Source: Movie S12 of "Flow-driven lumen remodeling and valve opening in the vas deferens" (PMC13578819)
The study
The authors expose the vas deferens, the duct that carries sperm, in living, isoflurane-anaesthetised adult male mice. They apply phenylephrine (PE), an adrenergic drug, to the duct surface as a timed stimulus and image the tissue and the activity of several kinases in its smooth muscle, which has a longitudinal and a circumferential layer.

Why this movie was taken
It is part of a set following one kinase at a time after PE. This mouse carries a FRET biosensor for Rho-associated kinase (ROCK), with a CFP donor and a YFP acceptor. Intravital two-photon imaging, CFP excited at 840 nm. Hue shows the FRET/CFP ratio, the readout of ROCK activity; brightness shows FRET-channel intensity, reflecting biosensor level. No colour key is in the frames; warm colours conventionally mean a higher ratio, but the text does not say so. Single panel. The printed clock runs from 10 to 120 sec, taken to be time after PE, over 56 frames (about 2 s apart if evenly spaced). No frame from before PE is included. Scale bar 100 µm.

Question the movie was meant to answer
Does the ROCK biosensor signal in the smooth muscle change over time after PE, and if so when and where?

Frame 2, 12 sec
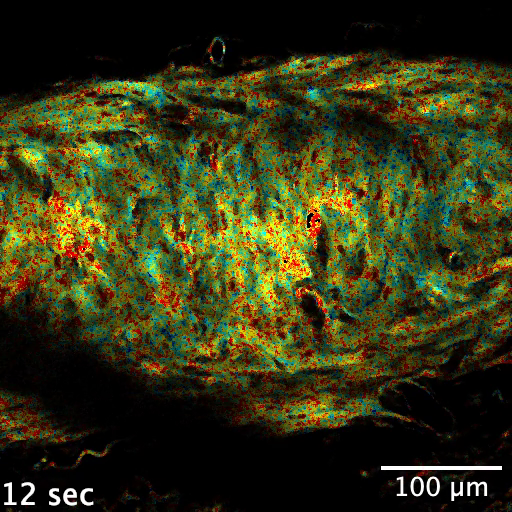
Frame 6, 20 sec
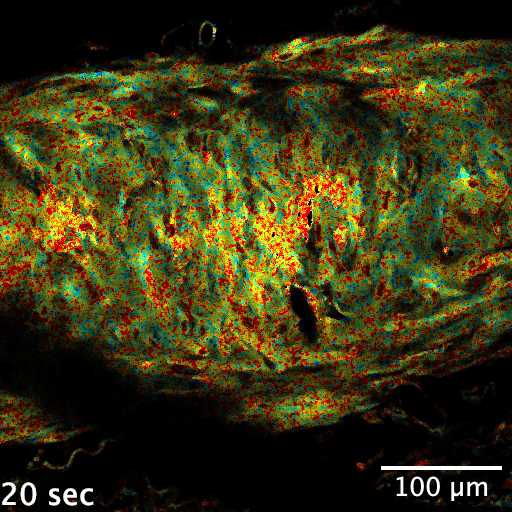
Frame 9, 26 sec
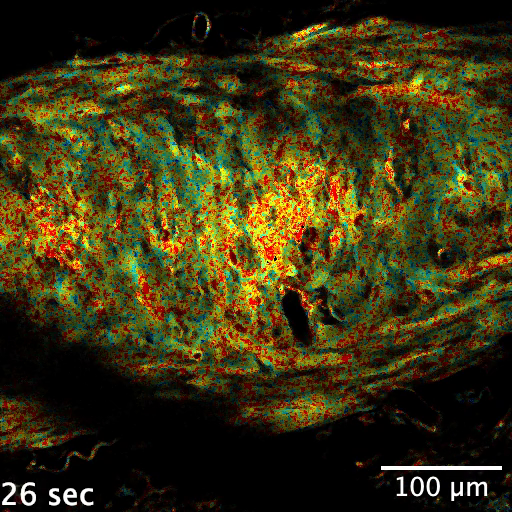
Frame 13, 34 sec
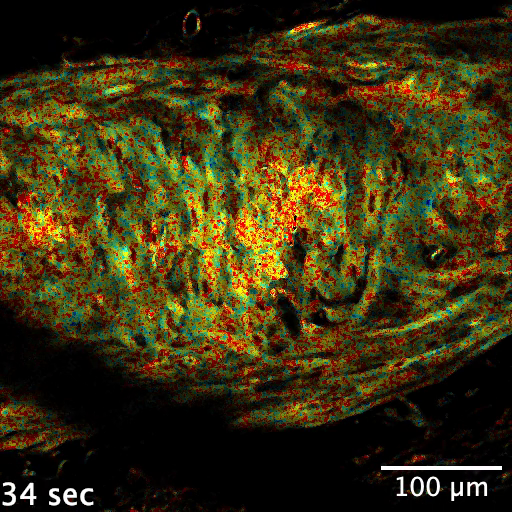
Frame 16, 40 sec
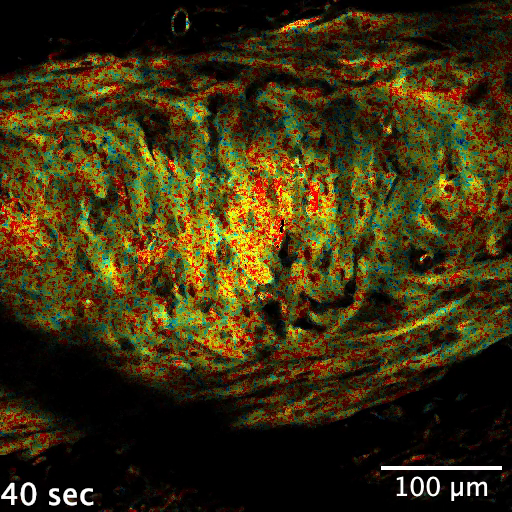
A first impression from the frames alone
Longitudinal layer ends with the highest ROCK readout while transverse muscle stops lower. Seen: near-vessel longitudinal bundles go from about one-quarter high-ratio area to nearly three-quarters, while much transverse muscle ends mixed. Inference: the layers may differ in alpha1-receptor density, RhoA coupling or phosphatase activity, letting longitudinal muscle hold shortening longer than the circumferential muscle holds closure. The longitudinal layer is also dimmer and nearer the edge, so offset or background effects and drug access remain alternatives.

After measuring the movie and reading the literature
Outer muscle layer reads slightly higher for ROCK
After an adrenergic drug, the ROCK sensor in one mouse's sperm duct rises in both muscle layers and ends modestly higher in the lengthwise outer layer, but that layer already leads at the first frame, the lead barely grows once brightness and distance from the duct edge are matched, and two unrelated kinase sensors end with a similar lead.

The wall of the vas deferens appears here as lengthwise muscle on two flanks with transverse muscle between. The first reader saw the flanks end with the highest ROCK readout. No frame precedes the drug, there is one mouse, and colour is not calibrated, so cause cannot be tested.

The observation itself is real. With layers separated by fibre direction, the longitudinal code rises from 0.693 to 0.880 and the transverse from 0.655 to 0.828. Longitudinal leads in 56 of 56 frames, and in 8 of 8 places along the two flanks by the end, though in only 7 of 8 at the start. Locally averaged warm area ends at 80% against 36%.

The reading is weaker than the picture. The lead is 0.038 at the first frame and 0.052 at the last. Red is the end of the scale, so a small shift there recolours many pixels. Readout also falls away from the duct edge inside each layer. When brightness and edge distance are matched, the lead stays near 0.03 throughout: 0.028 in the first eight frames, 0.031 in the last eight. A fit that undoes the clipping leaves a small growth, 0.025 to 0.044 matched and 0.039 to 0.094 unmatched, so a slightly larger longitudinal response is still possible.

The other sensors count against a ROCK-specific story. After the same matching, longitudinal muscle also leads in 56 of 56 frames of the PKA movie and 56 of 56 of the ERK movie, ending at 0.058 and 0.076. Their scales and mice differ, so sizes cannot be compared strictly, but a longitudinal lead is not special to ROCK. Structures just above the duct also warm, so part of the rise may be shared by the field.

I conclude that ROCK rises in both layers, with a small longitudinal lead that is mostly present from the first frame and partly follows position. Receptor density, RhoA coupling, phosphatase and longer holding are untested; neither layer declines by 120 s, and the authors do not treat 10 mM phenylephrine as selective for alpha1 receptors.

The source paper plots ROCK by layer in Fig. 5A' for three mice and says both layers rise and stay elevated, naming no difference. That figure could not be opened, and the supplement has no kinase data. A review already links ROCK to adrenergic contraction of this duct. At most, the unremarked longitudinal lead is new, and the unseen plot may show it.

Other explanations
1. A real, larger ROCK response in longitudinal muscle (about 15%). FOR: clip-corrected growth; both flanks; lead in 56 of 56 frames. AGAINST: matched mean gap does not grow; other sensors end with a similar lead.
2. Drug access or position alone, no layer identity (about 20%). FOR: PE is put on the surface; adding edge distance to a regression cuts the layer term from 0.052 to 0.007 at 10 s and from 0.057 to 0.028 at 120 s. AGAINST: about 0.03 remains after matching. Layer and distance are confounded (r -0.67 to -0.77), and image distance is not depth.
3. Artefact: background subtraction, dim-pixel noise, movement, bleaching (about 10%). FOR: L is dimmer (V 0.34 vs 0.49), the dimmest pixels are redder in both layers (at 120 s dimmest T is 0.872 vs 0.811-0.842 in brighter T), and structures just above the duct also warm, 0.71 to 0.85, so part of the rise may be shared by the field, though a vessel could itself respond to PE and few pixels are involved. AGAINST: the lead holds at equal brightness; FRET brightness is nearly flat (L 0.356 to 0.335, T 0.485 to 0.489).

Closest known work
PMC13578819 (source, passages opened): nearest. Same movie, and the same layer comparison is plotted in Fig. 5A'. What is left as new: at most the remark that longitudinal muscle reads somewhat higher for ROCK, which the text does not make and the unseen plot may already show.
PMC3749770 (review, passages opened): ROCK-2 in mouse vas deferens, Rho-kinase inhibitors reduce noradrenaline contraction, alpha1A receptors act in both longitudinal and circular human muscle, some antagonists differ by layer. Differs: no ROCK activity by layer.
PMC8068296 (opening passages opened): adrenoceptor staining in cat and rat vas deferens; no ROCK by layer in the passages read.
Abstract openings only: PMC11377391 and PMC9546997 (mouse vas deferens adrenergic contraction), PMC5112504 (intravital ERK FRET in bladder, urothelium but not detrusor), PMC11548655 (another ROCK sensor, in cells).

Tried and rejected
- 'Only ROCK keeps its gap while PKA and ERK converge': I held this on unmatched means and dropped it; after matching all three keep a longitudinal lead.
- Dimness as the whole cause: rejected.
- One-flank effect: rejected, both flanks.
- Clipping as the whole cause: not enough, the clip-corrected gap still widens.
- Earlier onset in longitudinal muscle: not supported; half-rise 36 s in L, 24 s in T, no baseline.
- Longer holding in longitudinal muscle: cannot be tested; no layer declines by 120 s.
- Off-duct structures as a stable reference: failed; those above the duct warm, those below show no steady change.
- Fig. 5A': unavailable. Seven searches found no layer-resolved ROCK activity in vas deferens; only titles and abstracts of open papers are searched.

